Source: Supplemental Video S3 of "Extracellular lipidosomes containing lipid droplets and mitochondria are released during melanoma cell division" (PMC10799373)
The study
The authors use electron microscopy, confocal microscopy and live imaging to study FEMX-I cells, a human melanoma line derived from a lymph node metastasis. They look at where lipid droplets and other organelles sit in these cells, and at extracellular vesicles. The cells have a body with two or three processes, whose ends the authors call "extremities".

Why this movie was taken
It is one of a set of live recordings of dividing FEMX-I cells. No drug treatment or gene silencing is mentioned for this movie. Cells were grown on fibronectin-coated glass-bottom dishes and incubated for 2 h before filming with LipidSpot 488, a dye that accumulates in lipid droplets (green). Grey is phase contrast. Single panel, widefield microscope, 20x objective, 37 °C. The clock at top right is in minutes, from 0 to 172; 87 frames, which works out at about 2 min per frame. Scale bar 10 µm.

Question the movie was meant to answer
What happens to the cell's processes, and to the lipid droplets, over the course of a division?

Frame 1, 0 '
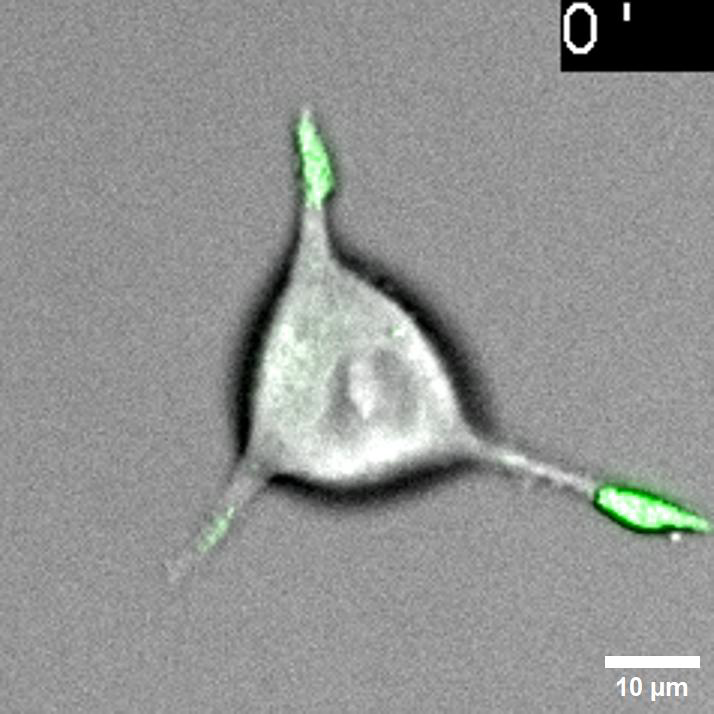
This is a single FEMX-I melanoma cell with a thick, compact body and three slender processes on fibronectin. In cells like this, microtubules and their motors usually carry organelles along such processes, while integrin adhesions hold the tips to the matrix. Lipid droplets, stores of neutral lipid wrapped in a phospholipid monolayer, can ride the same tracks.

Here the droplets are strongly polarised toward the periphery. LipidSpot fills two swollen extremities, while the narrow shafts joining them to the body carry almost none. The third process holds a smaller cluster, and the body has only weak signal beside the central clear area plus an isolated spot near its edge. Such packing probably reflects outward transport and retention at the tips, though one frame cannot show movement.

Division puts this arrangement to the test: mitotic cells normally round up, loosen adhesions and rebuild their microtubules into a spindle. The movie asks whether the processes retract, and whether their droplets return to the body and are shared between daughters.

No furrow has formed and all three processes are extended. The dense, elongated structure in the clear area could be a nucleolus within an interphase or early prophase nucleus, or already aligned chromosomes flanked by an organelle-poor spindle; the coming frames should decide.

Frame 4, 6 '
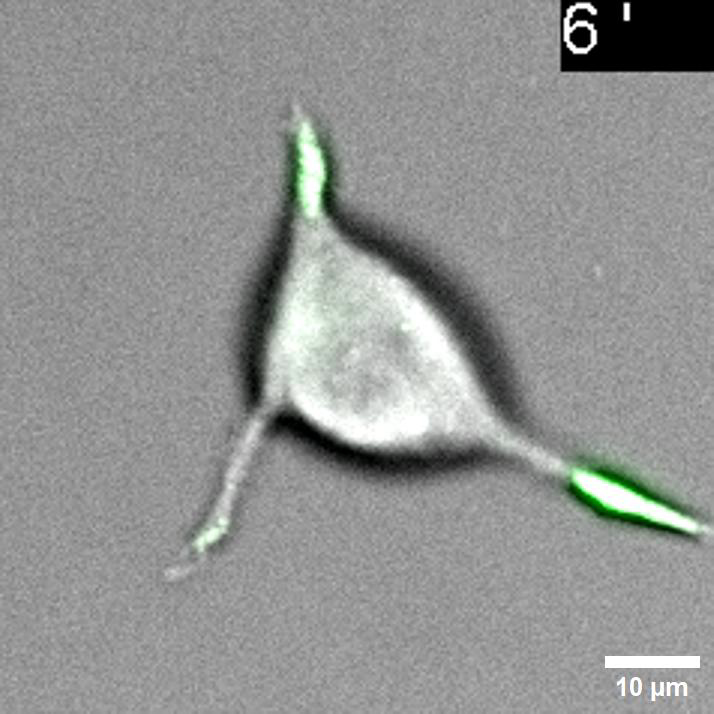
The cell is starting to reorganise its shape, probably through cortical actomyosin tension, but nothing yet shows that it has entered mitosis. The body withdraws from the droplet-poor process, whose tip stays put, so the shaft is drawn out longer and thinner. Meanwhile the shafts to the two droplet-rich extremities shorten, leaving the body stretched between them. Their tips barely move, suggesting adhesion to fibronectin persists.

The elongated dense body in the clear area, sharp at 0 and 2 minutes, fades by 4, and the boundary of that area is indistinct by 6. Nucleolar disassembly and envelope breakdown would do this. However, the individual droplets blur at the same time and the dark phase fringe around the cell widens from about 3 to 5 µm, so a focus shift explains the loss at least as well. A nucleolus in an intact nucleus remains the simpler reading, since the cell is still well spread and no separating chromosome masses appear.

The droplets remain in the extremities, with no clear flow into the body. LipidSpot merges into a brighter, smoother streak there, which probably reflects the same defocus rather than tighter packing.

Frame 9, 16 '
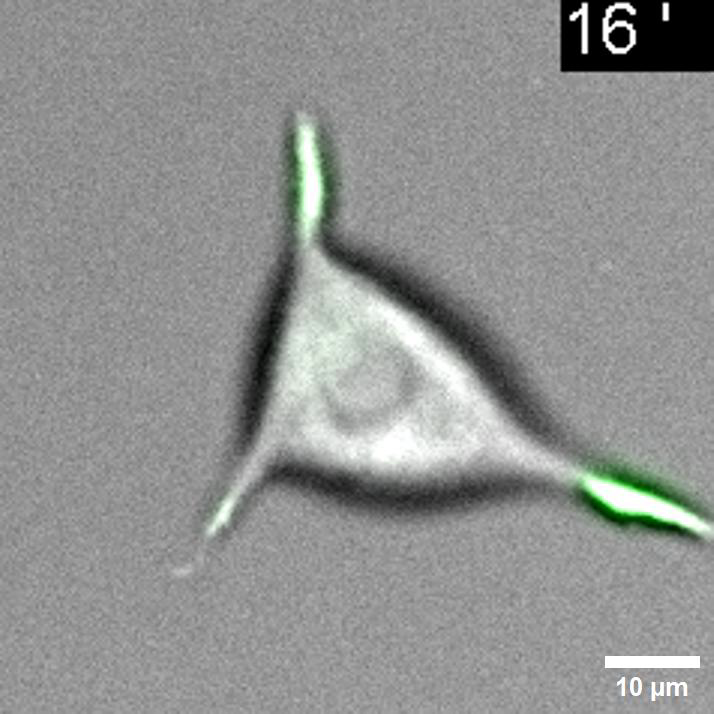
The cell keeps its nucleus central while the pull between its processes shifts. The granular central area darkens and compacts by 12 minutes, then resolves at 14 to 16 minutes into a dark ring about 9 µm across with a paler middle. The phase fringe is still broad and the droplets still blurred, so this is most simply the nucleus, with its dense contents out of focus. Early prometaphase chromosomes can also form a ring around the nascent spindle, but that is less likely in a cell this spread. Chromosome condensation in prophase cannot be judged.

The cell has not rounded up: all three processes persist and hold the body in a taut triangle. The body's earlier withdrawal from the droplet-poor process was not sustained; it now moves back toward it, shortening and thickening the shaft. That process's droplet cluster shifts a few micrometres bodyward, leaving a thin strand at the tip, probably still anchored. The opposite droplet-rich extremity is stretched longer and narrower as the body moves away. Its LipidSpot-filled droplets, and those of the other rich extremity, still do not visibly enter the body.

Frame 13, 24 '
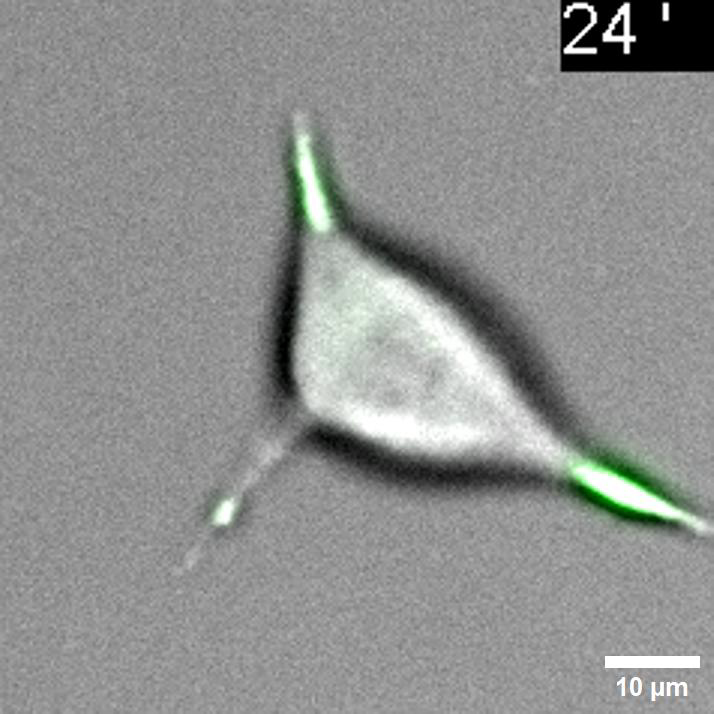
The cell's cortex starts to pull the body in from one process, while its nuclear stage stays uncertain. The dark ring tightens at 18 minutes, flattens into a broader oval by 20 to 22 minutes, and is only a patchy dark area by 24. The nucleus may be turning or changing shape, but the cell is still out of focus and a change in focal depth would look similar. No metaphase plate or separating chromosome masses are visible, so mitosis has not been shown to have begun.

The body again withdraws from the droplet-poor process, by about 5 µm and mostly after 20 minutes, and its corner there becomes blunter. The shaft is drawn out thin while the tip holds, which suggests cortical contraction working against a surviving adhesion. The droplet cluster condenses into a compact bead that stays in place rather than following the body. In the upper extremity, the shaft has shortened until the LipidSpot-rich droplets abut the body, but they do not visibly enter it.

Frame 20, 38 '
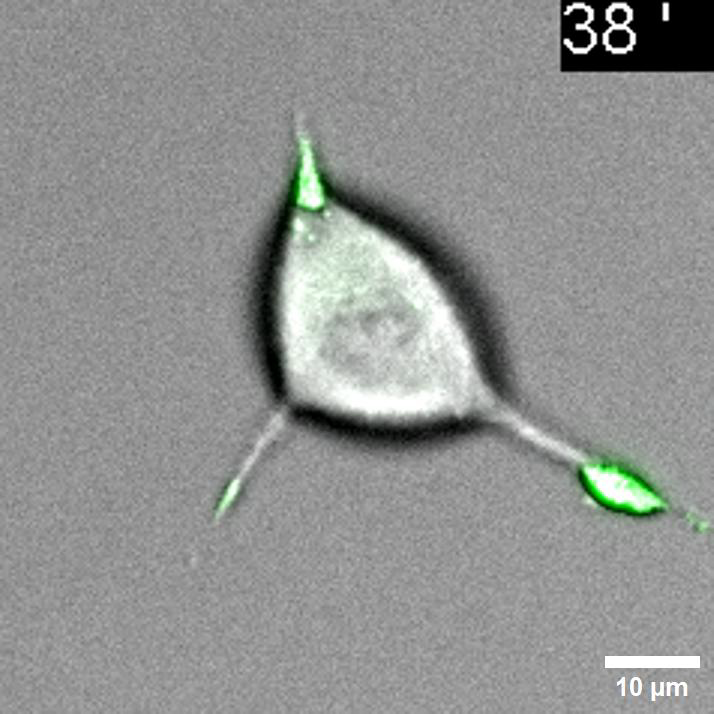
The cell is now drawing its body in more strongly, probably as cortical actomyosin tension overcomes the pull of its processes in preparation for mitosis. Most of the change falls between 28 and 32 minutes, when the body withdraws about 9 µm from the large droplet-rich extremity, drawing out a thin, nearly droplet-free shaft. The LipidSpot-rich mass does not follow: it stays in place and shortens into a compact swelling, with a small cluster left near the outer tip. Contraction thus draws in the cell body while the droplets stay outside, perhaps because the swelling remains attached or its droplets are held together.

The upper extremity behaves differently. The body advances into its base, and by 38 minutes a few droplets lie just inside the body, the first visible sign of entry. In the droplet-poor process, the outermost thread fades by 38 minutes, leaving a faint spot, so its tip may be detaching.

The nucleus is again a mottled dark area with an irregular rim, becoming clearer as focus improves and individual droplets sharpen. Prophase condensation is possible, but no chromosome separation is visible.

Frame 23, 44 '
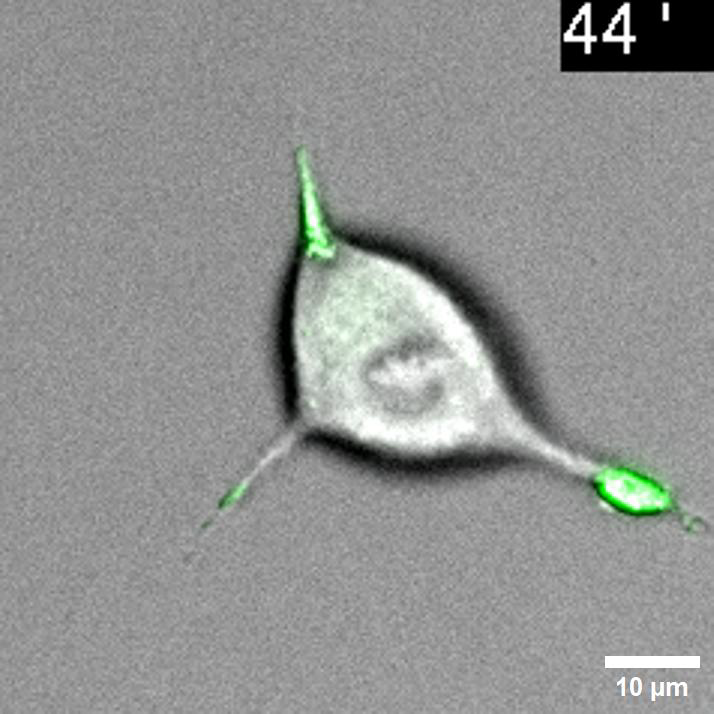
The cell is shifting its body rather than simply rounding, probably because cortical tension is pulling against processes that hold unequally. The body and nucleus move together about 5 µm away from the upper extremity and toward the large droplet-rich one, whose shaft shortens and widens at its base. The upper extremity's LipidSpot-rich cone follows at its base while its tip lags, stretching it longer and thinner. This suggests the droplets are mechanically coupled to the retreating body, yet nearly all remain outside it.

A few small droplets do appear along the body's edge, spread by 42 minutes between the upper and droplet-poor processes. They may have come from the upper extremity, but 2-minute sampling cannot trace them.

The droplet-poor process again shows an outer thread, so my earlier suggestion of tip detachment is weakened.

The nucleus sharpens at 44 minutes into a dark horseshoe about 8–10 µm across around an elongated dense body. This closely resembles the dense body of the first minutes and returns with sharp focus, so it is probably a persisting nucleolus and the cell has probably not yet broken down its nuclear envelope. A metaphase plate flanked by clear spindle zones is the main alternative, but would be unusual in a cell still held out by three processes; no furrow is visible.

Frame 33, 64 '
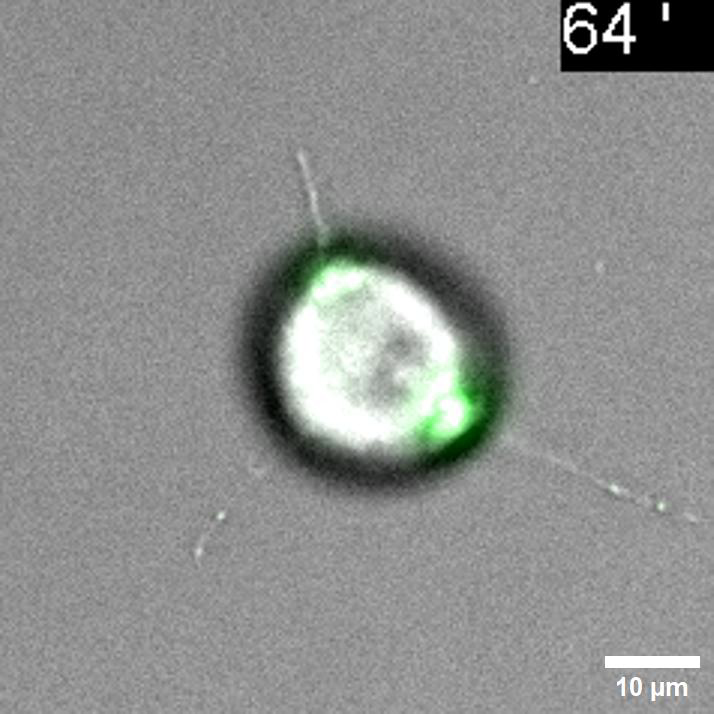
The cell now completes its mitotic rounding and draws all three processes in, returning their droplets to the body. Little moves until 50 minutes. The droplet-poor process then gives way first: its cluster slides bodyward by 54 minutes and is no longer distinct outside the body by 60. The large LipidSpot-rich swelling travels as one compact mass, touching the body at 60 minutes and merging into its edge by 64, about 10 µm in the last 4 minutes. The upper cone sinks in too. The two large masses enter at separate sites and have not mixed through the cytoplasm.

Cortical contraction and loosened adhesion probably drive this; in other cells, kindlin loss dismantles focal adhesions at mitotic entry while small adhesions survive on retraction fibres [PMC9106588]. Here thin threads keep their old positions. Specks on two of them carry LipidSpot, so a little lipid is probably left along the fibres.

The dense nuclear body stays distinct to 52 minutes, then gives way to two dark patches with a dimmer gap as the cell rounds. In other FEMX-I cells of this study nucleoli vanish during rounding, so the envelope probably breaks down in this interval, although the thickening cell is also going out of focus. No furrow is visible.

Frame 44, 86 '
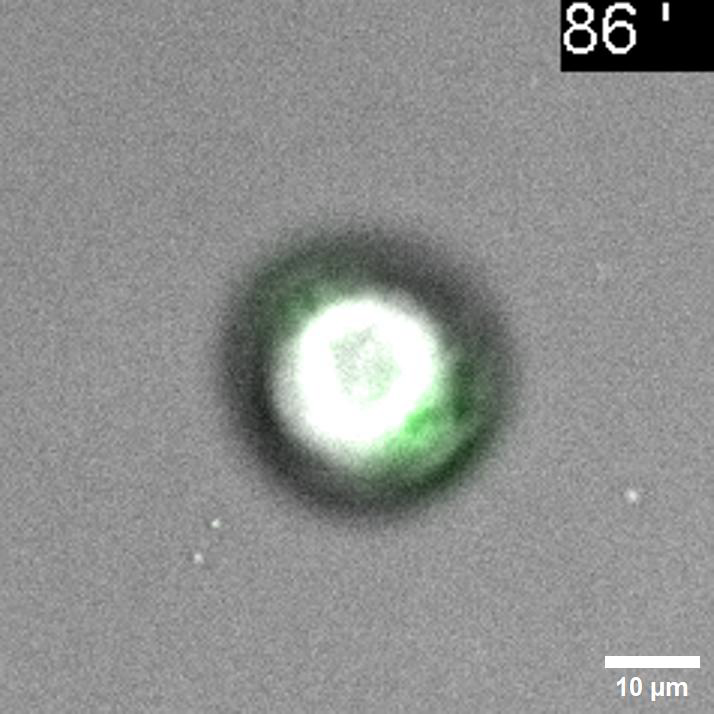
The mitotic cell loses its last visible tethers and becomes almost spherical, leaving small remnants on the fibronectin. The thread from the large droplet-rich extremity breaks by 66 minutes into separate beads, and by 68 only one bead remains near where its two outer specks lay; its membrane probably recoiled or coalesced. The upper thread is no longer visible by 72 minutes, and the body's shape then evens out, as expected if cortical tension is no longer opposed by anchored fibres. Two specks still mark the droplet-poor tip. The LipidSpot seen on these fibres before they broke is no longer detectable in the remnants, but such small signals sit near the detection limit, so their lipid content is unclear.

The droplets stay polarised: LipidSpot still marks a larger patch and a fainter one on opposite sides, each where an extremity merged. The compact mass spreads along the cell's edge, though part of its blurring probably reflects the rounded body rising out of focus.

From 76 to 86 minutes little changes. The chromosomes are obscured and no furrow appears, so prometaphase or metaphase is likely but unproven.

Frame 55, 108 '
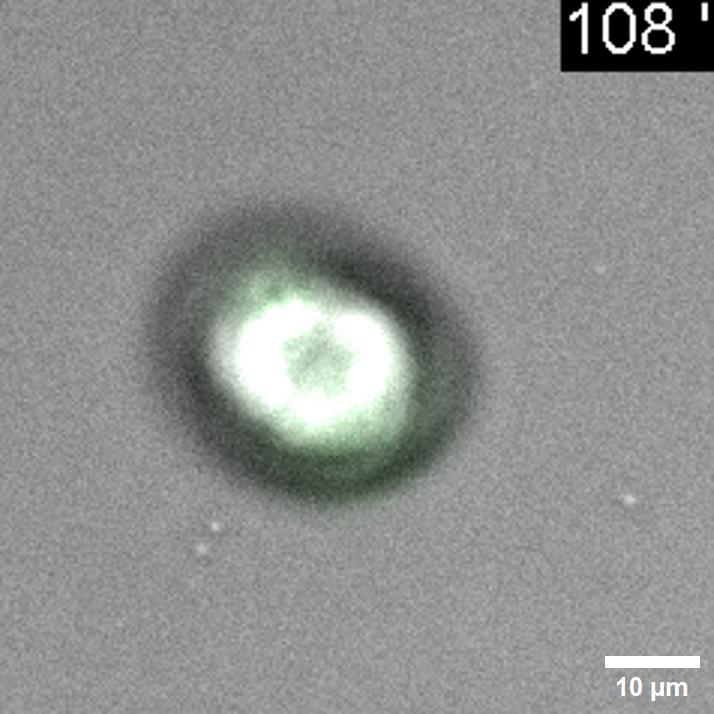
The cell has probably satisfied its spindle checkpoint and entered anaphase, with cytokinesis just beginning. It stays almost spherical until 104 minutes. By 108 it is elongated, with a shallow indentation on one flank and a hint of a second opposite. Spindle elongation and an actomyosin ring contracting at the equator would produce this, although the chromosomes remain hidden and a lopsided cortical contraction is possible. About 44 minutes have passed since rounding was complete. If the envelope broke down during rounding, this is an ordinary length for mitosis rather than a prolonged arrest.

The droplets keep two separate patches, but not fixed ones. Between 86 and 98 minutes the larger patch slides roughly 40° around the cell's edge while the fainter one stays, so the whole cell is not simply turning. The new long axis then lies some 45° from the line joining the patches. The fainter patch sits toward one future pole, but the larger now lies close to the equator, so its inheritance is hard to predict. LipidSpot dims gradually from about 100 minutes, more likely from shape and focus changes than lipid consumption.

The cell drifts about 3 µm while its remnants stay nearly in place, consistent with weak anchorage.

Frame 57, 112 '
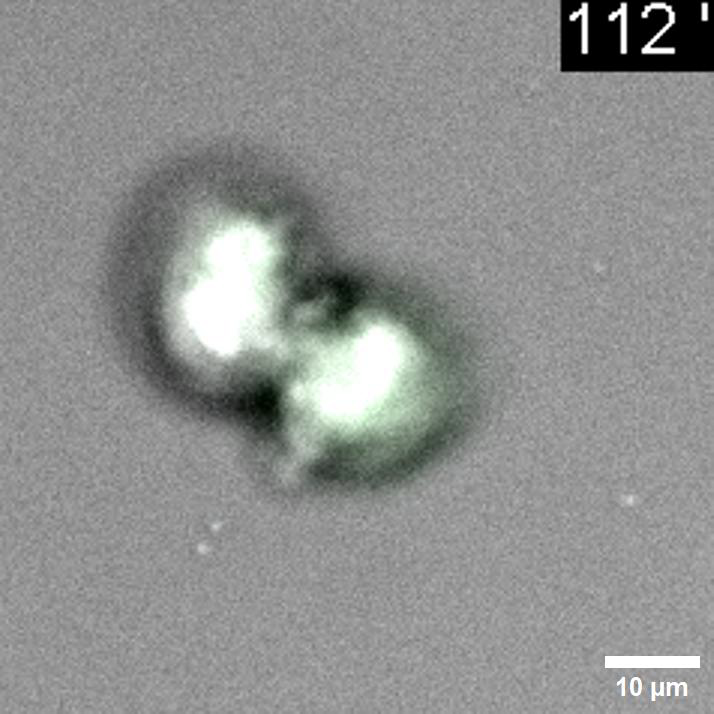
The cell is now in cytokinesis, which confirms that the shape change at 108 minutes was the start of division. An actomyosin ring is probably tightening at the equator. Notches deepen from both flanks by 110 minutes, and by 112 two rounded daughters are joined by a neck only about 5 µm across. The daughters' centres also move apart, probably helped by spindle elongation. Chromosomes are still not resolved, and abscission, the final cut, has not been shown.

LipidSpot is present in both daughters but looks clearly stronger and more diffuse in the one nearer the former large droplet-rich extremity, so the droplets are probably shared unequally. The bright phase halo and differing focal heights make the ratio uncertain.

Small projections appear beside the furrow, one at the daughter's edge by 110 minutes and longer by 112. They are probably blebs venting pressure from the contracting cortex, though they could be early protrusions. The remnants on the fibronectin remain behind.

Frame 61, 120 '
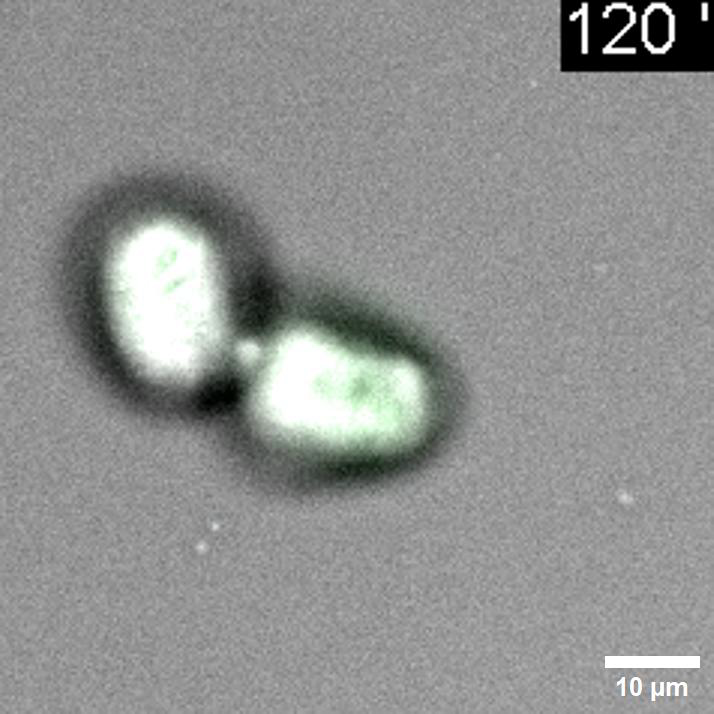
The daughters have nearly finished furrowing and now appear joined only by a narrow intercellular bridge. The neck shrinks to a strand about 2 µm wide by 114 minutes. Two small beads lie there at 116, and one bead about 2–3 µm across sits between the daughters at 118 and 120. It could be the midbody, where compacted spindle microtubules normally prepare for abscission, but a leftover bleb is also possible. Abscission is not visible.

The projections beside the furrow withdraw or move within 4 minutes, which favours blebs over early processes. Both daughters elongate; one briefly becomes two-lobed at 116 minutes, then shortens into a smooth oval by 120. Uneven cortical tension settling after ring closure probably explains this better than spreading, since no new processes appear.

LipidSpot remains in both daughters. In the more strongly labelled one, it shows mainly toward the end away from the bridge, so its droplets probably remain near the old pole, although the phase halo masks signal elsewhere.

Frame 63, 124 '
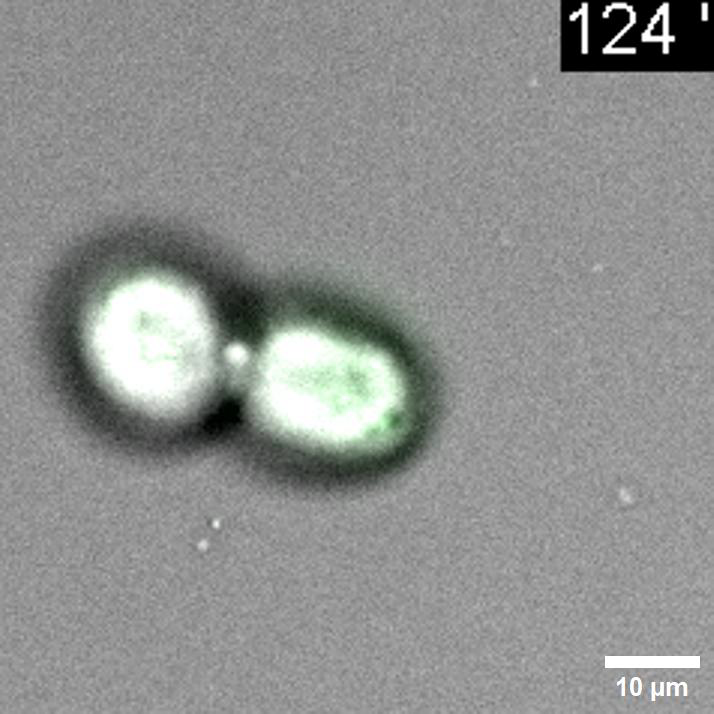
The daughters relax into rounder shapes while still apparently tethered, as expected when cortical tension evens out after the contractile ring has closed. The more weakly labelled daughter goes from an oval about 17 µm long to nearly round. The other shortens from about 19 to 16 µm, its outer end drawing in toward the bridge. Neither extends a process.

The first daughter's centre also moves about 5 µm while the bead between the cells shifts only about 1 µm, so this daughter swings around the junction as if hinged there. This suggests the bridge is intact but flexible, and that fibronectin adhesion is still weak. Faint material spans the gap beside the bead by 124 minutes. The bead may therefore sit against the bridge rather than within it, which slightly weakens my midbody reading.

In the more strongly labelled daughter, small distinct LipidSpot spots appear at the outer edge by 124 minutes. This supports droplets staying near the old pole, though their sharpening may reflect focus.

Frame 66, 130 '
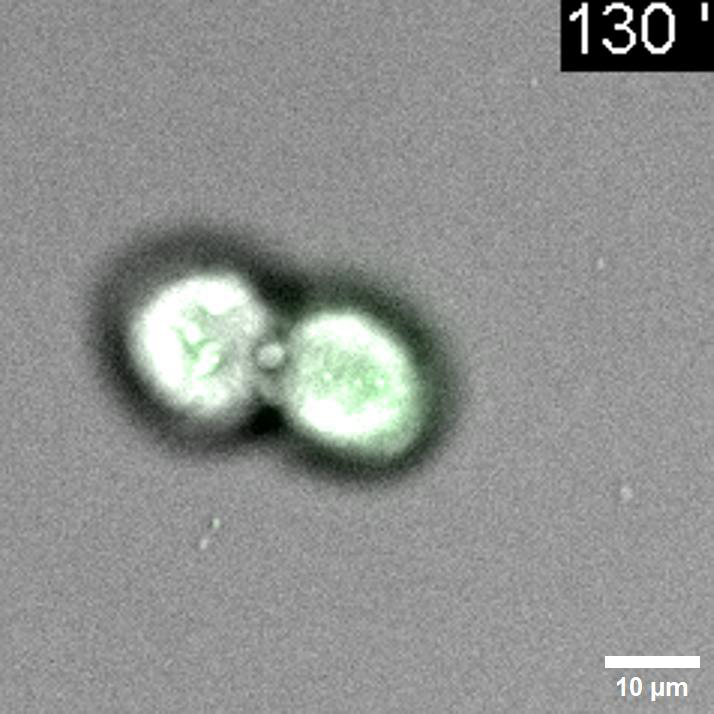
The daughters draw together while still apparently joined. Their centres close from about 19 to 16–17 µm, mostly because the weakly labelled daughter moves about 5 µm toward its sister. The bead and sister shift the same way by roughly 3 µm, while the remnants on the fibronectin stay put. The pair therefore moves as a linked unit with little firm anchorage, which fits an intact bridge, perhaps with new contact between the daughters, rather than separation by abscission.

The more strongly labelled daughter rounds up further by 126 minutes. The other flattens on its bridge-facing side, where its halo dims and internal texture emerges by 130; this may be early flattening as it leaves mitosis, though focus may contribute. The bead now looks like a round, rimmed body beside faint bridging material, favouring a bleb or vesicle over a midbody.

LipidSpot remains stronger in the same daughter, but its edge spots blur into a broader granular signal, so confinement of droplets to the old pole is less certain. No processes have regrown.

